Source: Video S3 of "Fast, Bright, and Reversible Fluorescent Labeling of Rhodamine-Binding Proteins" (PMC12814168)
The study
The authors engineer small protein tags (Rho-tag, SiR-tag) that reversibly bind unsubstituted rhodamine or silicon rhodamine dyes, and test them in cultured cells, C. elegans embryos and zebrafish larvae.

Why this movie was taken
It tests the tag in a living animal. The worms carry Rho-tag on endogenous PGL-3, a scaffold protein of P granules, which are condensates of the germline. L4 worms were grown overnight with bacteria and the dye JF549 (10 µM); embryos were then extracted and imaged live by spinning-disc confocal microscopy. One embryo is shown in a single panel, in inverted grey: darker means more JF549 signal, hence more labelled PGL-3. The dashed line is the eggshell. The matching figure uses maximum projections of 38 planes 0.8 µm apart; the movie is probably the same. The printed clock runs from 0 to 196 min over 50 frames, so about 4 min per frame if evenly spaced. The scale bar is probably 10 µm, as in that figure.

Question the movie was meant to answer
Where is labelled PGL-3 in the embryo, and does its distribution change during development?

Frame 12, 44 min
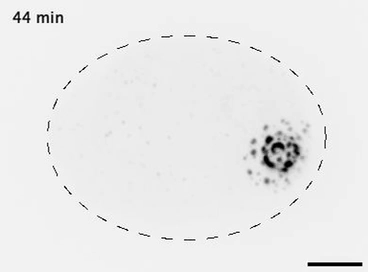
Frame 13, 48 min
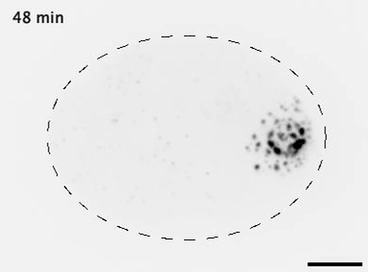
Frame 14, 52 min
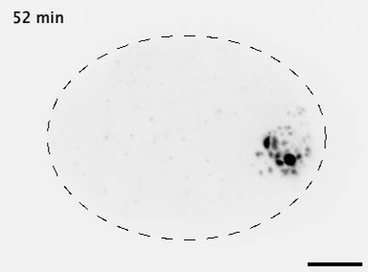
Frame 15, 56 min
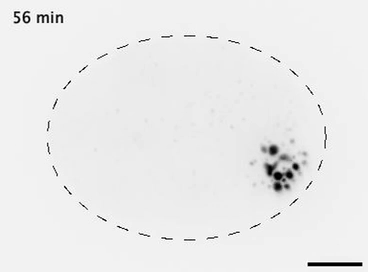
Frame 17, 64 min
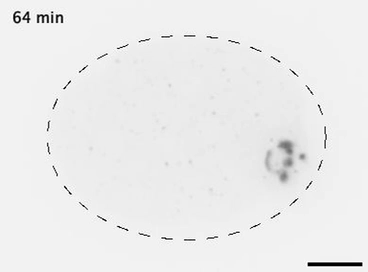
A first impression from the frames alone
Germline PGL-3 signal drops abruptly within one four-minute step. Seen: at 56 min the cell holds about six near-black round droplets plus small granules. By 60 min only about five paler, larger-edged, elongated bodies remain and most small granules are gone. The egg background and somatic specks do not dim with it, and the dark level does not return for over an hour, apart from one brief droplet at 68 min noted earlier. Inference: too fast for bleaching, and larger than an equal split between two daughters unless much PGL-3 also dissolved or went to an invisible pool. No labelled sister pool appears, so PGL-3 entering a sister would have to disperse very fast. Movement of the cell deeper into the egg could also dim and blur it.

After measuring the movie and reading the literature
Worm germ-cell granule glow halves in four minutes
In one worm embryo, the labelled germ granules lose about half of their recorded light between two images four minutes apart, but they also turn broader and softer at that moment, so the movie cannot tell whether protein left the granules or the cell moved to where it is imaged poorly.

The test that matters first: this movie cannot say whether germ granules lost PGL-3, because it is a clipped maximum projection of one embryo without depth or raw sums.

What is seen is solid. Germ-region signal is flat from 52 to 56 min and falls 54% by 60 min, the largest of 49 steps; the next largest is 22%. All 11 resolvable small granules vanish, and six large bodies become five paler ones. Somatic specks and backgrounds do not fall, so exposure or bleaching are unlikely; one coarse background estimate varied by 16%. The drop is less isolated than described: signal had already slid 26% since 40 min, slides on to 112 min, then recovers nearly fivefold.

The reason is open. At that same step the germ bodies become wide: matched for amplitude, sigma goes from 2.2 pixels before to 4.2 in frame 16 (five bodies), while somatic specks stay at 1.4. One droplet darkens again at 68 min. This suggests that the cell came to lie where it is poorly imaged. Two outside facts lean that way: the single P4 still in Fig. S19 is dark, and wild-type P4 is reported as highly enriched for PGL-3, though neither measures P3 against P4.

Several results go against the optical reading. From frame 16 on, width does not follow brightness (rho -0.15), and the bright late granules are wide too. Blur within the plane would keep 92% of the sum and enlarge area, but area shrank. A toy model fits true 50% loss as well as axial broadening or a cut stack. Position in the plane does not explain it. Fused, larger, less dense bodies would also look wide and pale.

For real release, neither a halo, nor a labelled sister, nor a prompt somatic gain is seen, but diluted protein could hide in a maximum projection. Dye unbinding alone should cost only about a fifth of brightness.

That this is the P3-to-P4 division is inferred: the paper labels P3 at 24 and P4 at 124 min, and scattered granules become a compact nuclear ring. No membrane or DNA marker dates it.

The paper prints a pale P4 without comment and skips the step. I found no published abrupt drop in the passages read. My ranking is poor imaging about 45%, real release 30%, small-granule partition 15%; "artefact" is a best guess, not a proof. Raw stacks with recorded depth would decide.

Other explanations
1) Real loss of PGL-3 from granules (release, turnover or partition lowering every body): about 30%. For: local, area and sum fit a 50% loss, clipping hides more, width does not track later brightness, widening may be fusion into larger, less dense bodies; regulated P granule disassembly is established for the zygote. Against: no halo beyond 30 px (radial mean 4-5 grey levels in frames 15 and 16); whole-egg sum falls 1.70e5 -> 0.93e5 with no prompt somatic gain. Well-diluted protein would be hard to see in a maximum projection, so this is weak. 2) Partition or clearing of small granules only: about 15%; explains 11 -> 0 small ones but not paling of the large ones. 3) Dye unbinding or redistribution: about 5%. JF549 free/bound brightness 85/105, so unbinding alone costs about 19%; somatic specks rise gradually, 28 -> 207 between 56 and 92 min. This could feed the later decline. 4) Bleaching: about 2%; signal rose until 44 min and later recovers. 5) Exposure, laser or display change: about 3%; backgrounds and specks steady.

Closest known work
Nearest: PMC8238508 (opened, passages): PGL-3 condensates highly enriched in wild-type P4 at the 28-cell stage; same protein and cell, but no P3-to-P4 time course in the passages read. PMC4296509 (opened, passages): live PGL-1/PGL-3, segregation through P4, MBK-2/PPTR-1/MEG-regulated disassembly shown for zygotes; no abrupt P4 drop in passages read. PMC9686995 (opened): P granules fully perinuclear in P4, same as the ring here. PMC7900827 (opened): PGL-1 granules begin nuclear association in P3, perinuclear in P4; stills. PMC10165536 (review, opened): nothing on this step in passages read. PMC7007223 (opened): no match for the words searched. PMC12107180 (abstract only): MEX-5 dissolves PGL-3 condensates in vitro. Left as possibly new: only the abrupt four-minute drop, if it is protein.

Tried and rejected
Global exposure/display change: not supported (one coarse estimate in a check varied by 16%). Lateral blur as sole cause: rejected, conserves sum and enlarges area. Width-tracks-brightness test of the depth idea: came out against it for frames 16-50, although the step itself shows broadening at matched amplitude. Xy position as cause: rejected. Halo of released protein: not seen; the faint halo in the log picture of a check is a few compressed grey levels. Early-frame width/amplitude as depth control: not clean. Toy 3D model: cannot separate optical from true loss. Germ-region spread: does not date the division. Somatic pattern correlation: not used, probably inflated by fixed outline or compression texture.

